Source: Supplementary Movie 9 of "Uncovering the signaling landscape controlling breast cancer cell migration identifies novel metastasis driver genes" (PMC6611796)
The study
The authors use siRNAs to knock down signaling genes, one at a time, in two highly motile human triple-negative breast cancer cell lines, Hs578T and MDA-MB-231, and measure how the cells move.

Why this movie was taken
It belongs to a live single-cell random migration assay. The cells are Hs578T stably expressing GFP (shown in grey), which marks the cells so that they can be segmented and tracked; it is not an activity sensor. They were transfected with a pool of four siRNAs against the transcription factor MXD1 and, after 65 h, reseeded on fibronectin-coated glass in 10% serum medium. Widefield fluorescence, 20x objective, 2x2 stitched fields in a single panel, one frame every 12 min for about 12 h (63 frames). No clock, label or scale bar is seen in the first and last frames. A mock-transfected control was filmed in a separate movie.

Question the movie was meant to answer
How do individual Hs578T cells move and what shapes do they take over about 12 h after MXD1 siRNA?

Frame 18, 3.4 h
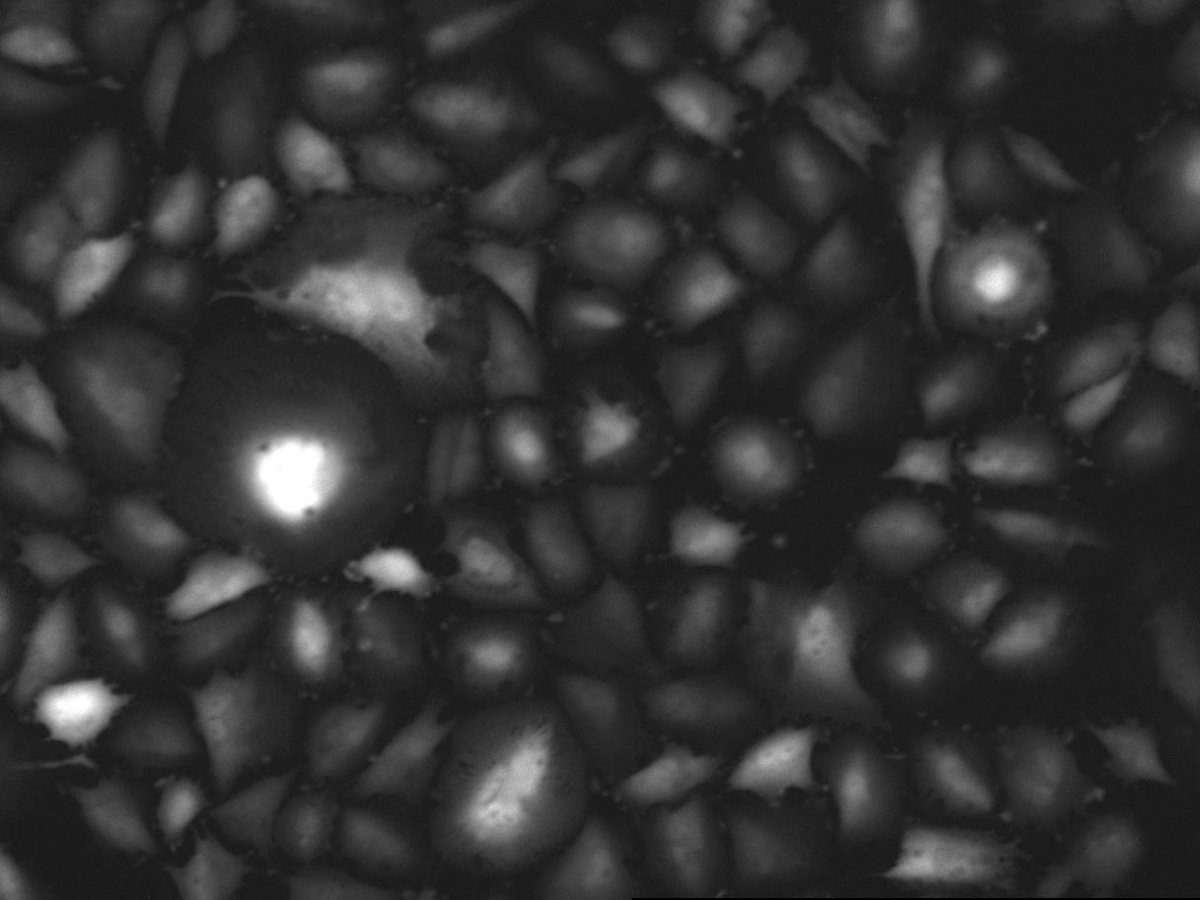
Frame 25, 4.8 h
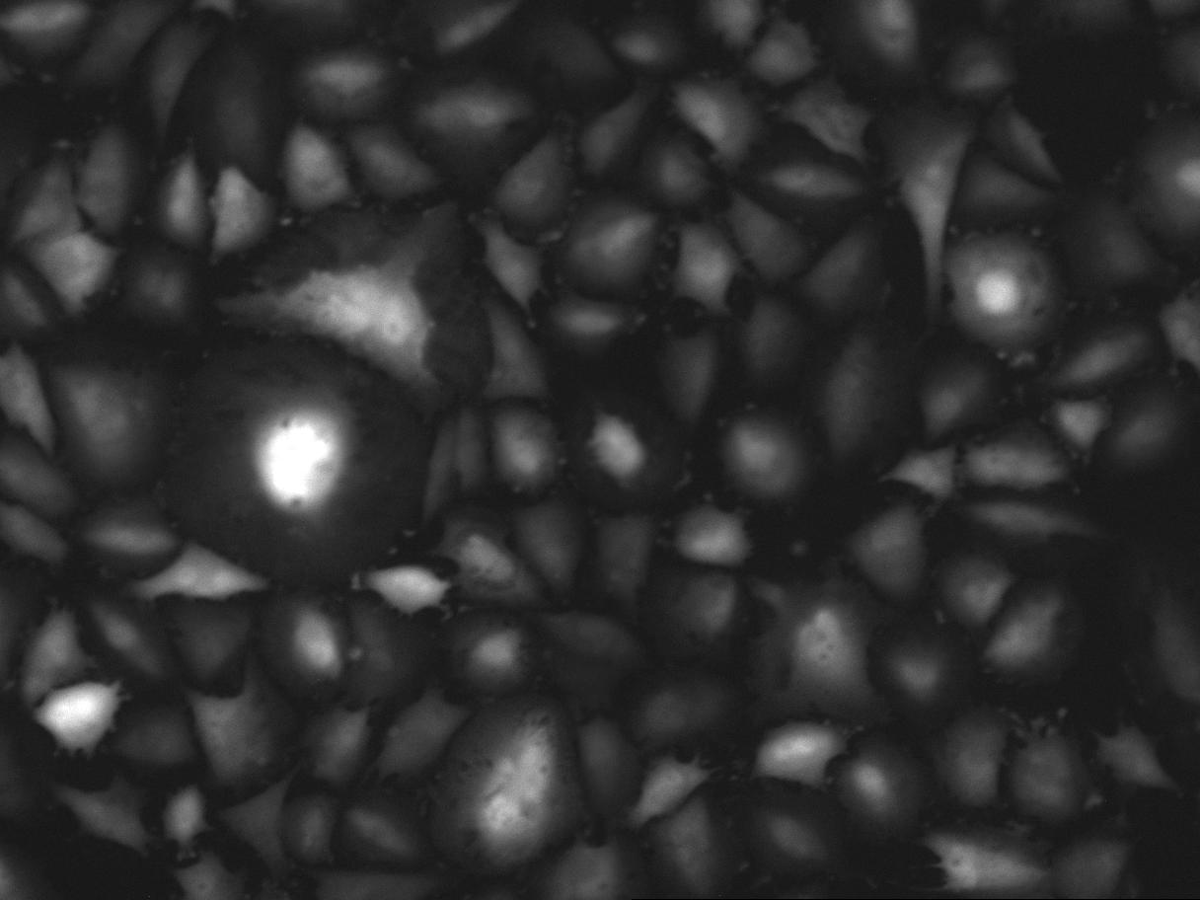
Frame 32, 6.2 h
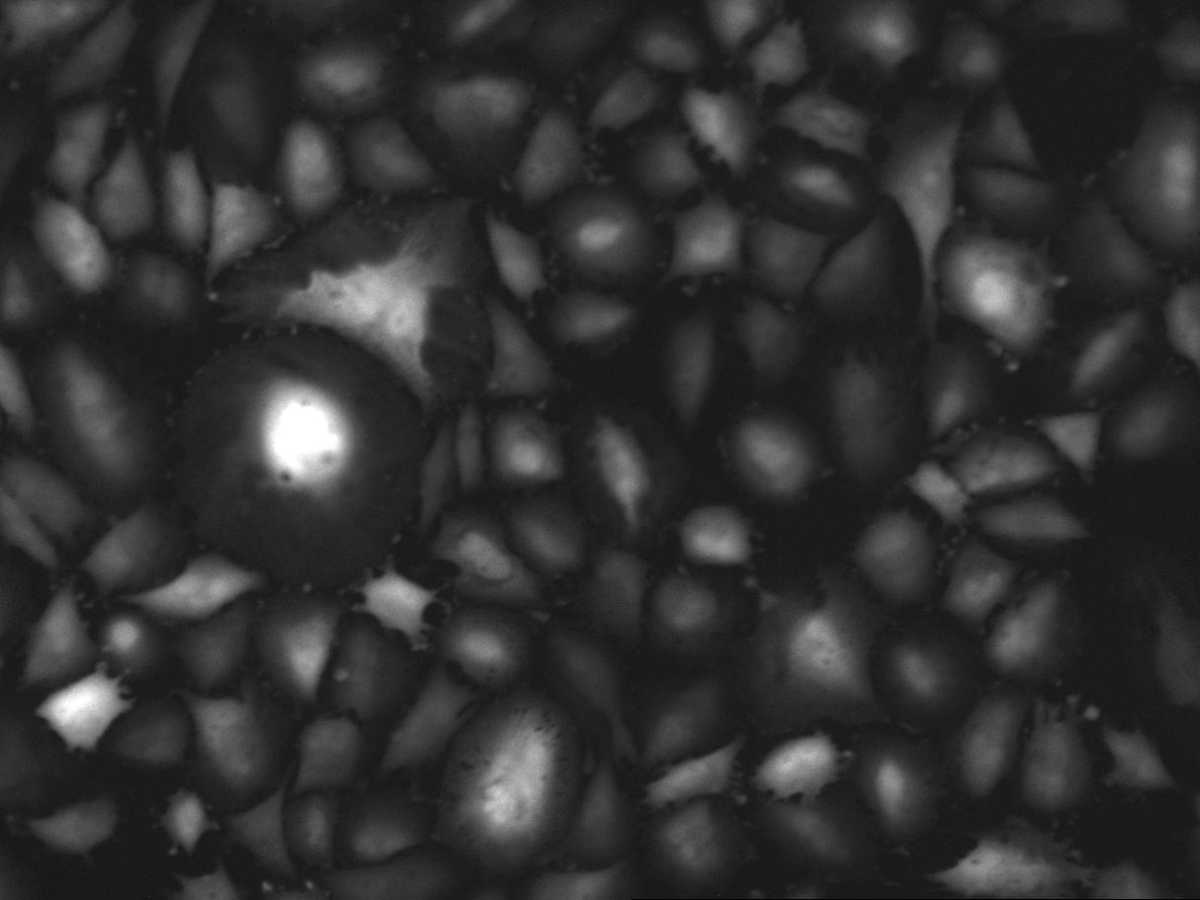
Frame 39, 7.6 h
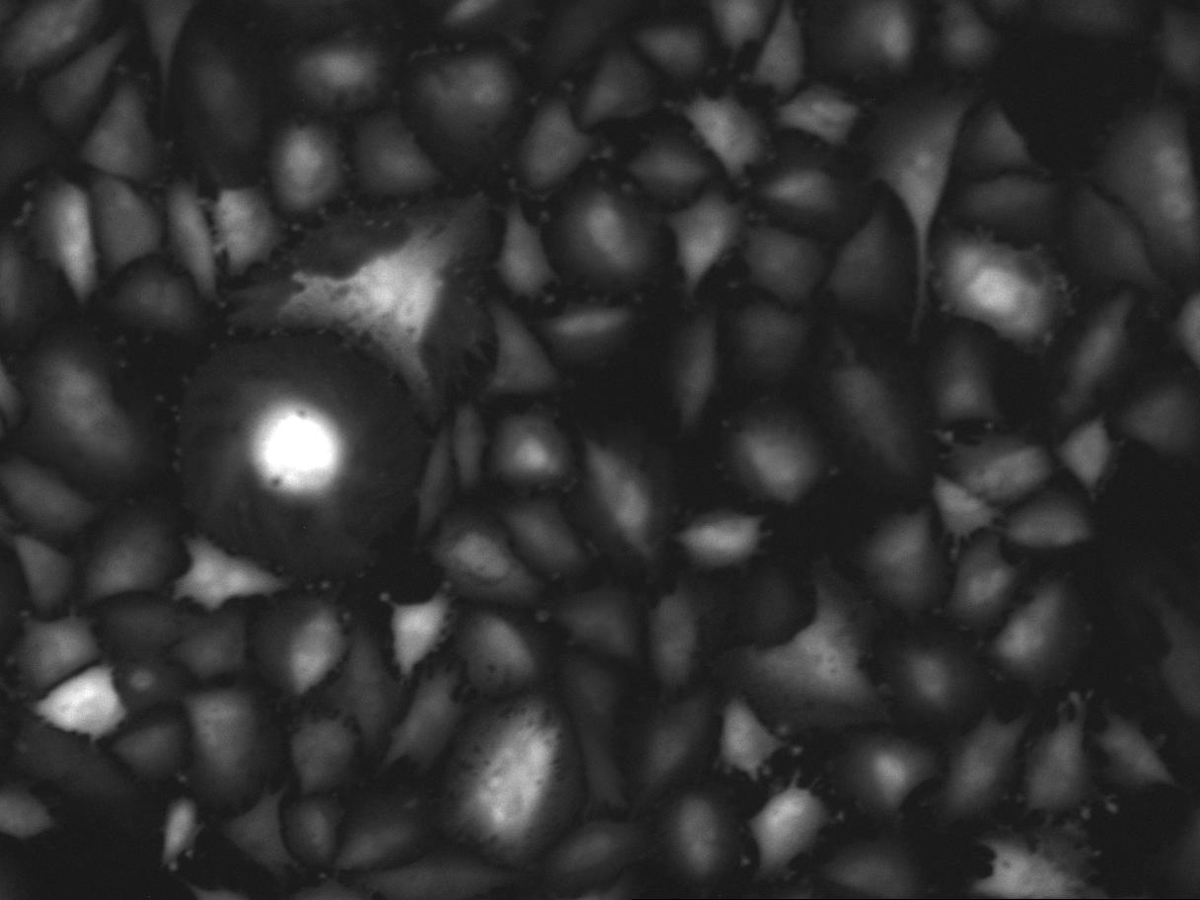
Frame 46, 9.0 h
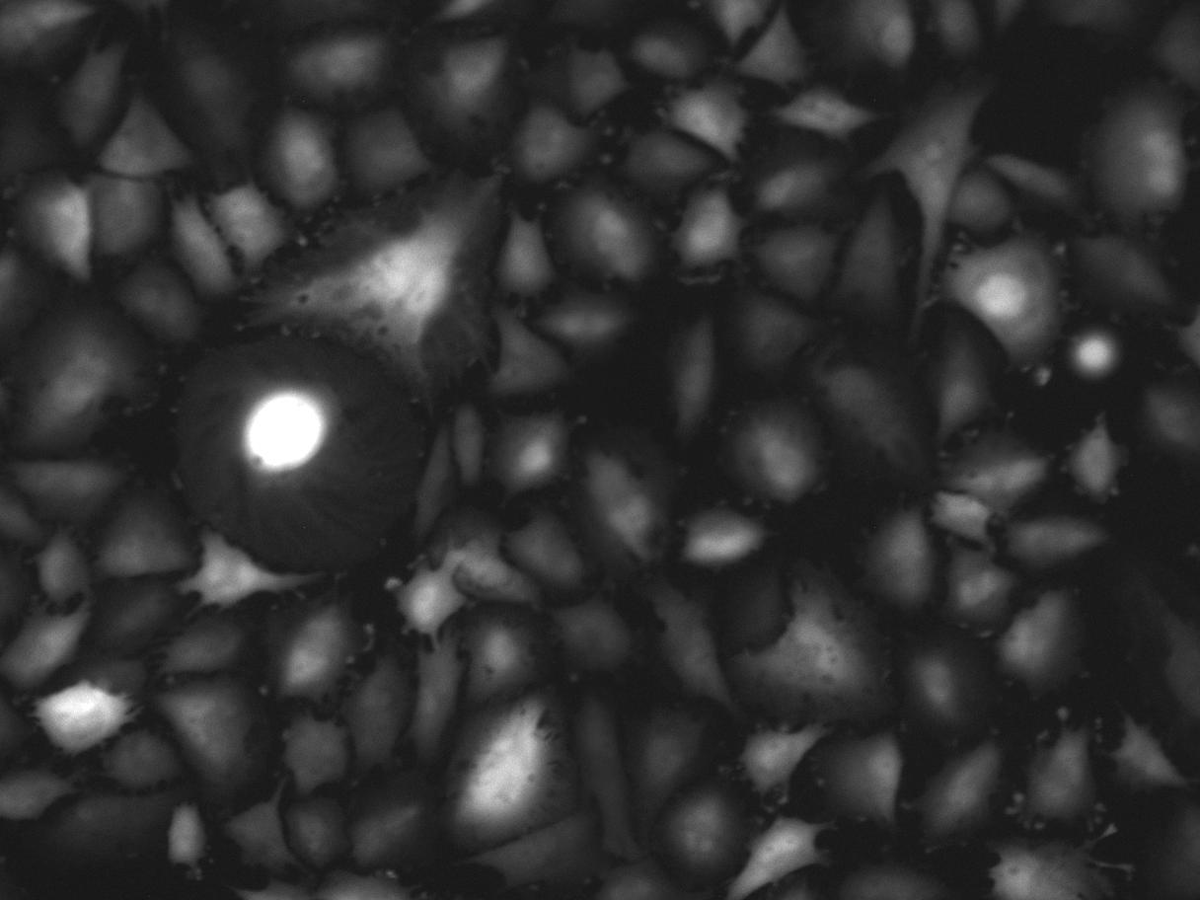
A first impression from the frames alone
The giant cell's central body slowly rotates in one consistent direction inside an anchored disc. Small dark spots at the rim of the thick body act as landmarks. One moves from about ten o'clock at 3.0 h through twelve at 6 h to about one at 8.4 h. A lower one moves from about five o'clock to about eight by 9.4 h. When the body becomes oval, its long axis keeps turning the same way from 8.8 to 12.4 h. The notes describe wandering, but this looks like persistent clockwise turning, roughly a quarter turn in 5 h and faster later. In other isotropically spread cells, the actin network can swirl with a fixed handedness, and nuclei can rotate by dynein or retrograde flow. Positions are estimated by eye and the image may be mirrored.

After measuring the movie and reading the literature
Giant breast cancer cell's centre turns slowly clockwise
In one very large, disc-shaped breast cancer cell that stays in place, the thick central body turned about 115 degrees clockwise (as displayed) over 9 hours while faint streaks in the surrounding disc leaned in a pinwheel; two other cells of the eight looked at closely, one of them untreated, also showed clockwise internal turning.

The tests that would show the cause (actin, nuclear and microtubule markers, inhibitors) and the handedness (mirror calibration, many giant cells) cannot be run on these movies. What follows is a measured motion with an inferred mechanism.

The giant cell is a thin, nearly circular disc with a thick, bright centre. Small dark inclusions, probably vacuoles, sit at the edge of that centre and can be followed. From frame 16 (3.0 h) the lower one moves from 67 to 182 degrees by frame 63, and the upper one from -143 to -62 degrees by frame 45. The line joining them turns 73 degrees, and two further spots turn the same way. The body is turning, about 12 degrees per hour, clockwise as displayed. It does not turn clockwise in the first three hours, while the body is elongated, and it pauses around 7-8 h. The first reader was right about the turning; late acceleration is not shown.

By eye the outer annulus shows no matching drift. Brightened frames reveal faint streaks curving like a pinwheel, outer ends counter-clockwise of inner ends; the bias appears at about the time rotation starts and fades near the end. Either the inner ends are carried clockwise while the rim stays attached, or tilted fibres drive the turning; cytoplasmic GFP cannot tell which.

MXD1 loss is not required. In the mock control one giant cell carries a vacuole 152 degrees clockwise in 6.4 h, and one round siPRPF4B cell turns a spot pair 115 degrees in 4.4 h. Handedness is weak: 3 of 3 landmark-tracked rotors are clockwise, but these are 3 of 8 cells viewed, and chance alone gives p=0.25. An automated estimate over 290 cells leans clockwise (114 v 75, p=0.009), with a median of 0.3 degrees per hour, large turners both ways, no lean in siITGB1 or siBPTF, and no significant lean in mock or siBUD31. One of its mock tracks conflicts with what I see.

The source text searched, Fig. 3 and the Supplementary Information search do not mention rotation. Elsewhere it is known: isolated Caco-2 cells rotate nucleus and cytoplasm clockwise (PMC12387757), and fibroblast or latrunculin-treated keratinocyte nuclei follow swirling actin (PMC6432717). Searches found no report in Hs578T or giant breast cancer cells. I call it a real new case of a known behaviour, actomyosin likely but untested, fixed chirality unproven.

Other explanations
1. Dynein or microtubule-driven nuclear rotation, which need not be chiral. For: known in adherent cells (general knowledge, not looked up); no marker here excludes it. Against: coherent tilt of disc streaks; in the mock cell the vacuole turned 152 deg while the line between its two nuclei turned only about 30-40 deg, noisily. About 20%.
2. Passive torque from neighbours or from the body's own wandering. For: the body centroid moves tens of pixels and neighbours move. Against: the sense is kept over 9 h while translation changes direction. About 8%.
3. Vacuoles crawling independently on a still body. For: the A-B spacing shrinks about 20%, and in the mock cell the vacuole did outrun the nuclei. Against: A, B and C turn together and the long axis also turns late. About 3%.
4. Sense of rotation is chance, separately for each cell (about handedness, not about the driver). For: only 3 landmark-tracked rotors (3 of 3 clockwise by chance: p=0.25 two-sided); large counter-clockwise tracks exist (-114, -94, -94, -92, -92 deg); no bias in siITGB1 or siBPTF. Against: weak pooled bias. About 65-70%; not excluded.

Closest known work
Nearest, PMC12387757 (passages read): isolated, circularly spread Caco-2 carcinoma cells rotate nucleus and cytoplasm clockwise, about 50 deg/h, on collagen and fibronectin, with a sinistral microtubule pinwheel; dorsal concentric actomyosin drives it. Same: stationary isotropic carcinoma cell, clockwise turning, pinwheel disc. Differs, and what is left as new: a mesenchymal breast line, a giant cell in a crowd, 4 times slower, starts and pauses, direction uncalibrated.
PMC6432717 (passages read): fibroblast actin swirls counter-clockwise with the nucleus; low latrunculin A makes keratinocytes swirl clockwise, nucleus included. Differs in micropattern confinement.
PMC9922260 (passages read): fibroblast radial fibres tilt right with anticlockwise swirling; profilin 1 knockdown reverses it. The tilt here is the mirror image of that control sense, as displayed.
PMC6085392 (search opening only): actin dysregulation in polyploid giant cancer cells; rotation not mentioned there.
PMC6237597 (opening only): nuclear rotation in Caco-2 monolayers.

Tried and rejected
First automatic spot tracker lost B at frame 29 and A at frame 36; replaced by keyframe seeding with local refinement. Body ellipse orientation unreliable while nearly round.
The automated registration is a lead only. A mock track at (544,242), frames 43-64, probably the mock giant cell, scored +98 deg clockwise, yet by eye that cell's long axis tilts counter-clockwise over frames 41-64; either its interior turns against its outline or the estimate is wrong there, and I could not resolve which. So the mock case rests on frames 1-33 only. Other tracks were mostly not checked by eye, whole-cell turning is not separated from internal turning, and cells share movies.
The nuclear-line angle in the mock cell is noisy (16, 38, 55, 41, 35, 62... deg), with poor scores for the second nucleus in several frames. The bottom giant cell in the main movie shows spots but no evident net rotation; the right-hand round cell has too little texture.

